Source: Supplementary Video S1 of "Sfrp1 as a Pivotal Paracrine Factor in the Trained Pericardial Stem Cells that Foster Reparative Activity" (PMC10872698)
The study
The authors isolate stem/stromal cells from the pericardial tissue of rats and mice 5 days after experimental myocardial infarction (MI-pSC) or sham surgery (Sham-pSC). Endothelial (CD31) and immune (CD45) cells are removed with magnetic beads, and the adherent cells are grown in culture. The two populations are compared in culture and after injection into infarcted hearts.

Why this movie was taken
It is part of the description of MI-pSC after myogenic induction, in which sub-confluent cultures are switched from 30% FCS to low-serum medium (3% FCS + 5% horse serum) for up to 2 weeks. It is a single greyscale transmitted-light view of living cells, with no fluorescent marker and no label, clock or scale bar in the frames shown. The donor species (rat or mouse), the day of induction, frame interval, playback speed and scale are not stated for this movie. Many of the 179 frames are repeats (about 49 are distinct).

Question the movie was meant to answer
What do the induced cells look like, and what, if anything, changes in them during the recording, and where?

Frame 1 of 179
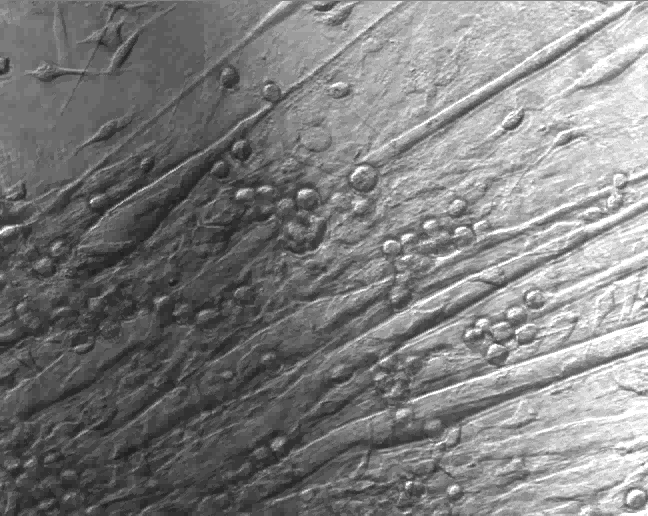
After the switch to low serum, this post-infarct pericardial stromal culture holds cells that look as if they have gone down a muscle path. Long, smooth-sided, roughly parallel cylinders cross much of the field, far longer and thicker than their spindle-shaped neighbours, and one swells into a broad, blunt end; this is the form of myotubes. In skeletal myoblast cultures, mitogen withdrawal drives cell-cycle exit, then alignment, fusion into multinucleate tubes and sarcomere assembly. Nuclei and striations cannot be made out here, so fusion and skeletal rather than cardiac identity remain inferences, and some thinner strands could be stretched or bundled stromal cells.

The culture is mixed. A flat, wrinkled layer of spread cells and probably matrix lies beneath the tubes, and scattered bipolar and branched cells occupy the sparser corner, so many cells have not taken the tube form. Rounded cells sit singly and in clusters on and between the tubes; they may be loosely attached progenitors, or detaching or dying cells.

The recording can test function: mature myotubes can fire spontaneously, release calcium from internal stores and shorten, tugging on attached neighbours. A single frame shows the architecture for contraction, but not yet any contraction.

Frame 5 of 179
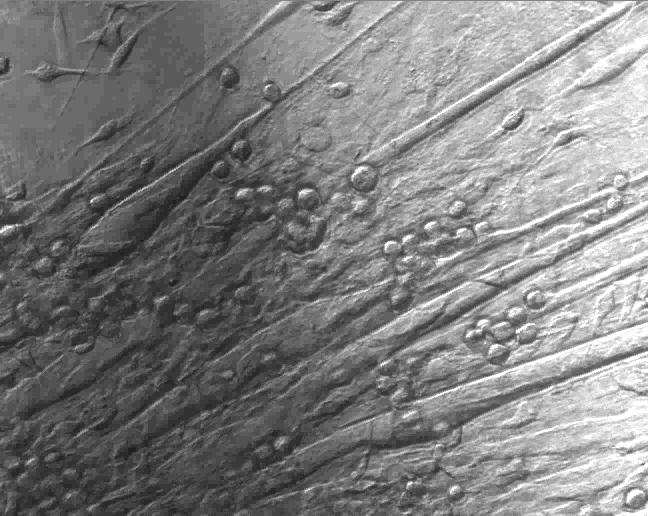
Two neighbouring tubes are now moving, which looks like the first active shortening. Along the lowest thick tube, two rounded cells ride about half a cell diameter toward its far right end, and the small cluster beside it shifts and changes arrangement. The middle tube bows sideways toward the compact cluster by about a quarter of a cell diameter, taking its transverse crease with it, and its lower border becomes stepped on one side of the crease and wavy on the other, as if it were bunching locally. The thick tube in the upper part of the field, its large rounded neighbour and the compact cluster between the moving tubes barely move, so this is not stage drift.

Force generated inside these tubes, probably by calcium-triggered actomyosin, and passed to attached cells would explain the pattern. The rounded cells seem to be carried passively. Pull from an unseen part of the tubes or slow remodelling remains possible; rapid relaxation and repetition would favour twitching. Sarcomeres are still not visible.

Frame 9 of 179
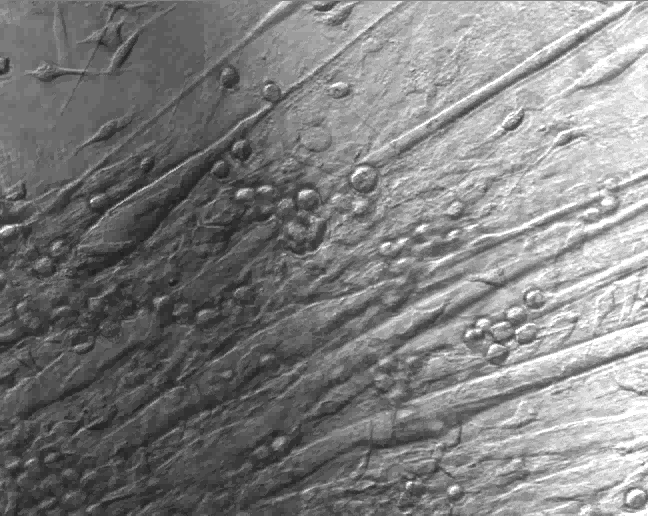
The lower tube now seems to relax after its first pull, while a third tube, just above the middle one, becomes mechanically active. On the lowest tube, the two rounded riders move most of the way back from the far right end, reversing their earlier direction. The middle tube's crease returns to its starting position and its border softens, though traces of the step and notch remain, so relaxation is not complete. This back-and-forth fits a twitch and elastic recoil better than slow remodelling.

Along the third tube, the row of rounded cells, a bend in its edge and the cells near its right end all shift the same way along its axis, toward its left part, so they are probably being carried by it. A tube segment much farther along roughly the same line, in the shaded part of the field, shifts slightly sideways at the same time, so the pull may reach along much of the tube. Several riders flatten and smear, suggesting fast motion or displacement out of focus rather than a real change in cell shape. The compact cluster between the tubes and the upper thick tube stay still. Whether the third tube is shortening, recoiling or being pulled by its neighbours is unresolved; repeated cycles would help decide.

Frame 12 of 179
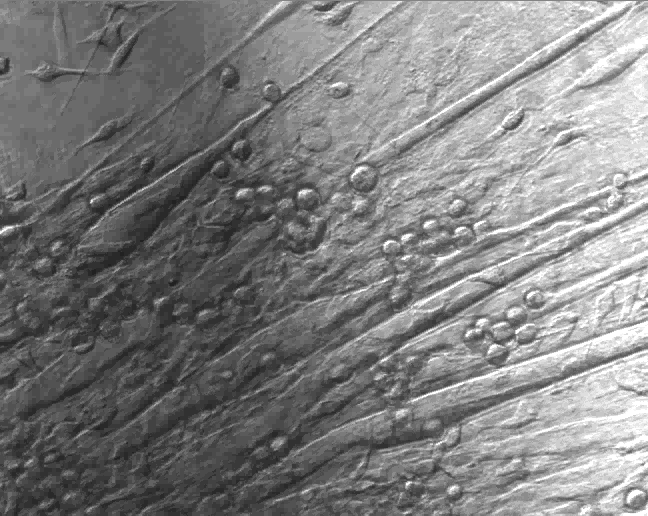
The active tubes now appear to be between pulls, straight and lengthened again, which fits relaxation after a twitch. Along the third tube, the rounded riders move less than a cell diameter toward its right end and regain sharp, round outlines, so their earlier flattening was motion or loss of focus, not a change of cell shape. The leftmost rider moves less than those farther along, hinting that the tube stretches rather than slides as a unit.

The middle tube loses the last of its jagged fold and regains a continuous, straight border on both sides of its crease. The lowest tube's edges also sharpen and straighten toward its left part. Calcium reuptake and cross-bridge detachment would probably let elastic attachments re-extend the tubes.

The compact cluster between them and the upper thick tube stay put, so the motion remains confined to this bundle. Whether its tubes fire together or tug on one another is still open.

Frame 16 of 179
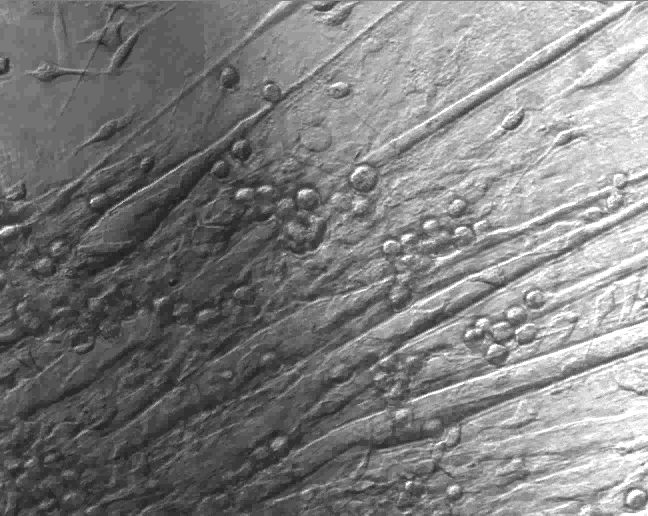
The tube bundle is at rest: none of the three active tubes visibly shortens or lengthens. The riders on the third tube keep their spacing and sharp outlines, the middle tube's border stays straight around its crease, and the lowest tube holds its extended shape.

This supports frame 12 as a relaxed state rather than a moment caught in mid-recoil. Slow remodelling or crawling would more likely have continued in small steps, so the stillness fits a brief pull followed by a pause. In spontaneously twitching muscle cells, such a pause reflects low cytosolic calcium while the membrane and internal stores recover; that is probably the case here, but calcium is not reported.

Because many frames in this movie are repeats, the stillness may cover little real time, and the length of the pause cannot be judged. A new pull from this same resting shape would be the stronger evidence for repeated contraction.

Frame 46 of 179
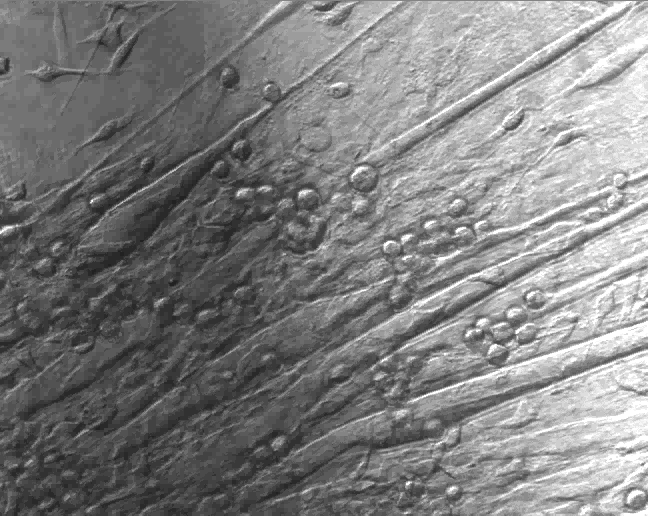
The tubes are contracting again and again and returning to the same resting length, the evidence for twitching that frame 16 lacked. The middle tube twice bows and bunches along its lower border and then straightens, the first time only about two-thirds as far as the second. The third tube also pulls twice, each time drawing its riders along its axis toward its left part and then letting them return. By now the riders, crease and tube edges are back almost exactly where they were, so the shortening is elastic and leaves no visible remodelling, detachment or new tube growth.

Both of the third tube's pulls come just before the middle tube bunches: the middle tube is still straight during each pull, and the third tube's riders are back at rest when the middle tube moves. These tubes therefore do not fire in lockstep, probably because each has its own calcium release and excitation, although a delayed mechanical or electrical link could also give this order. Primary rat myotubes in culture can become electrically independent, though partly fused neighbours may stay coupled [PMC5095645], so this timing suits skeletal-like tubes but does not settle identity. The upper thick tube and compact cluster stay quiet, so contractility remains confined to certain tubes.

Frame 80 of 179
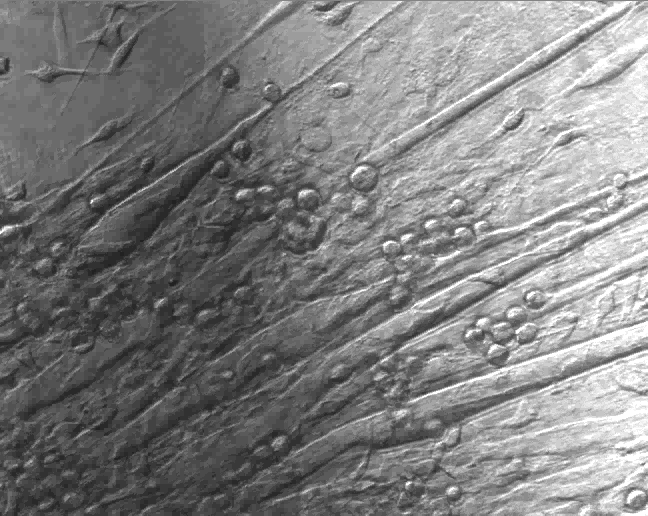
The tubes are still twitching and recovering fully. Riders, crease and tube borders are back at their resting positions, with no visible detachment, lasting shortening or new tube formation. This implies elastic anchorage and repeated resetting of the contractile machinery, probably by calcium reuptake. Because frames repeat, neither beat rate nor resistance to fatigue can be judged.

The tubes can now be seen to act together as well as apart. First all three are caught active at once: the third tube's riders smear and lie far toward its left part while the middle tube bunches and the lowest tube's riders shift toward its right end. After recovery, the third tube pulls alone beside a straight middle tube. Then the middle and lowest tubes pull strongly while the third tube's riders are only partly displaced, so it is caught early or late in its own cycle. The tubes are not locked together, but their activity can overlap, through chance, mechanical pull or intermittent coupling.

The compact cluster and upper thick tube remain quiet, so tube-like shape alone does not predict contraction; the quiet tube may be less mature or simply unexcited.

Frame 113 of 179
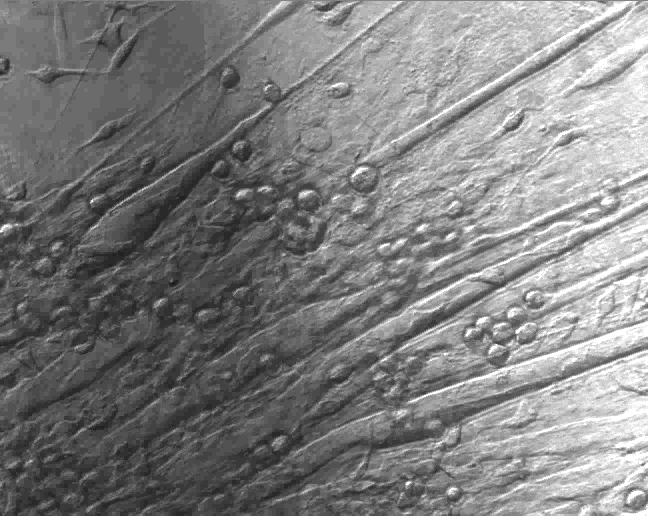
The culture's contractile state has not changed: the same three tubes still twitch and recover, while the upper thick tube and the compact cluster stay quiet. The middle and lowest tubes pull first, the middle tube becoming stepped and the lowest tube's riders shifting toward its right end, while the third tube's riders hold their place along the axis. As these two relax, the third tube gives a partial pull. All then return to rest. The middle and lowest tubes next pull together again, with the third tube's riders sharp and in place, and finally the third tube pulls alone, carrying its riders leftward while the middle tube lies straight.

The riders near the right end of the row travel about twice as far as the leftmost one, roughly two-thirds against one-third of a cell diameter, so this tube probably shortens along its length toward a firmer left anchorage. They blur as they go, from motion or from being lifted out of focus.

The third tube pulled just before the middle tube around frames 20 and 39, together with it at frame 57, and now follows it. Such a sliding order suggests separate pacing with chance overlap rather than one tube triggering the other, though the sampling is too coarse to be sure.

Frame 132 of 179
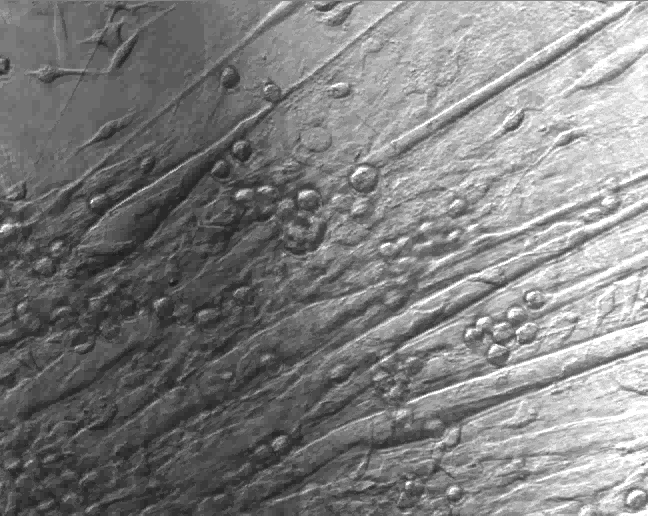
The culture's contractile state is unchanged: the same three tubes twitch and recover to the same resting shape, while the upper thick tube and the compact cluster stay quiet. The third tube first releases its pull and its riders return to sharp outlines. The middle tube then becomes stepped on either side of its crease while the third tube's riders hold their place along the axis. After a pause, the third tube draws its riders back toward its left part, beside a straight middle tube.

As the middle tube bunches, riders on the lowest tube again shift about half a cell diameter toward its right end, as they have at every earlier middle-tube pull. These two may share excitation or a mechanical link, while the third appears to fire separately; it now trails them by more than it did at frame 113, continuing the slide in their relative timing.

The riders now lie less far left than at frame 113, most simply because the pull is caught at another phase. It is not evidence of fatigue.

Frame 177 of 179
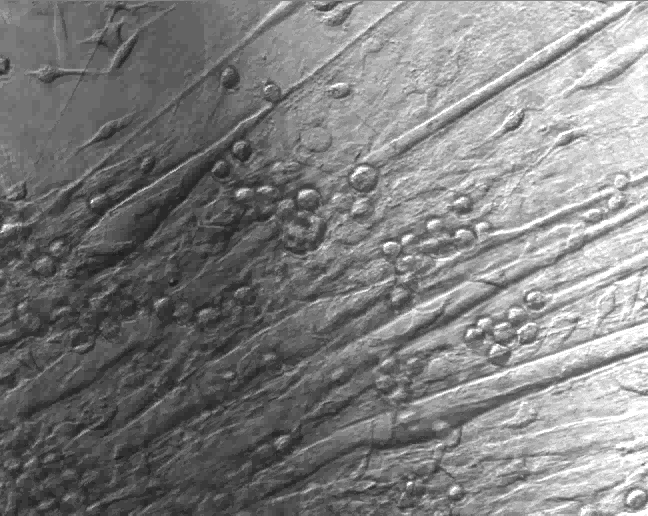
The middle and lowest tubes have pulled together three times, strengthening the idea that these two share excitation or a mechanical link. The third tube joined the first of these, its riders smeared and far to the left, and then pulled again alone, with the longest excursion yet, about four-fifths of a cell diameter, beside a straight middle tube. At that full reach the riders are sharp, so their earlier smearing was probably motion rather than being lifted out of focus. Since then the third tube has stayed relaxed through two further pulls of its neighbours, the last of which is under way now.

The middle tube straightens again by the next distinct image after each pull, while the left part of the lowest tube lags once before returning. Quick recovery and a quiet gap fit brief calcium release followed by reuptake, though calcium is not reported and repeated frames hide the true rate.

One rounded cell just above the row of riders has crept about a third of its diameter away from them, by slow crawling or by being worked loose; its neighbours have not.

Overall, the recording shows elastic, repeated contraction in three tubes, with no lasting growth, fusion or detachment. The upper thick tube, compact cluster and spindle cells never visibly contract, so functional maturation is patchy. Probably these are skeletal-like myotubes, but without nuclei, striations or markers, their identity and stromal origin remain unproven.

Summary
After the switch to low serum, this post-infarct pericardial stromal culture contains long, thick, parallel tubes resembling myotubes, among flat, spindle-shaped and rounded cells (frame 1). Three neighbouring tubes contract repeatedly. The middle and lowest move first (frame 5), and the third, just above them, has drawn its riders leftward by frame 9. By frames 12–16 all are straight again.

The middle and lowest tubes pull together eleven times, starting at frames 5, 24, 42, 57, 76, 91, 109, 124, 143, 158 and 177. The third tube is caught pulling eleven times, at frames 9, 20, 39, 57, 68, 76, 95, 113, 132, 143 and 151, and then rests to the end. Riders on the lowest tube shift up to about half a cell diameter toward its right end; those on the third shift up to about four-fifths of a diameter the other way. Dim tube segments in the shaded lower left shift slightly in time with each group.

Riders and borders return close to their resting positions, so the attachments behave elastically. Calcium-triggered actomyosin and calcium reuptake probably drive each cycle, though neither is reported. I saw no lasting fusion, growth or detachment; one rounded cell above the third tube's riders crept about a third of its diameter. Repeats are single images held for several frames, and no contracted image recurs later, so these are separate events rather than looped footage.

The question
The movie answers this partly. Induced cells include long, smooth, myotube-like cylinders, but many remain spindle-shaped, flat or rounded (frame 1). What changes is mechanical: three tubes in the central-to-lower bundle shorten or bunch and recover, carrying attached cells. Compare rest at frames 1 and 46 with the third tube pulling at frames 68 and 151, the middle and lowest active at frames 124 and 177, and all three at frame 143. The upper thick tube, compact cluster and spindle cells show no contraction of their own.

Spontaneous twitching is clear. Skeletal or cardiac identity, multinucleation, stromal origin, true beat rate and any dependence on infarction are not, because there are no markers, timing or sham comparison.

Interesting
1. The middle and lowest tubes move together at all eleven events, while the third slides past them: just before them at frames 20 and 39, with them at 57, 76 and 143, after them at 95, 113 and 132. This suggests one unit of two tubes and a separately paced third, with chance overlap. The pair may be branches of one syncytium, electrically coupled or mechanically linked. Cultured rat myotubes can be independent or, when partly fused, coupled [PMC5095645], and murine ones can synchronise with age [PMC6190753], so timing alone does not identify the lineage. I am confident of the co-movement, not its cause. Fast calcium imaging, dye injection, gap-junction block and cutting one tube would separate these.

2. The middle and lowest tubes' events recur every 15–19 frames (four or five distinct images); the third's usually come 18–19 frames apart, with extra pulls after 8–11. This suggests pacemaker-like activity. Confidence is low to moderate: each twitch occupies only one or two distinct images, so beats may be missed and the rhythm distorted. High-speed recording with sodium-channel, L-type calcium-channel or ryanodine-receptor blockers would test its source.

3. The thick, blunt-ended upper tube stays quiet, so form and contractility are uncoupled here. It may be immature, unexcited or damaged. I am confident that no movement is visible, not why. Electrical or caffeine stimulation followed by staining for α-actinin, myosin heavy chain and nuclei would distinguish these; Pax7 lineage tracing would test whether the tubes arose from carried-over skeletal progenitors.

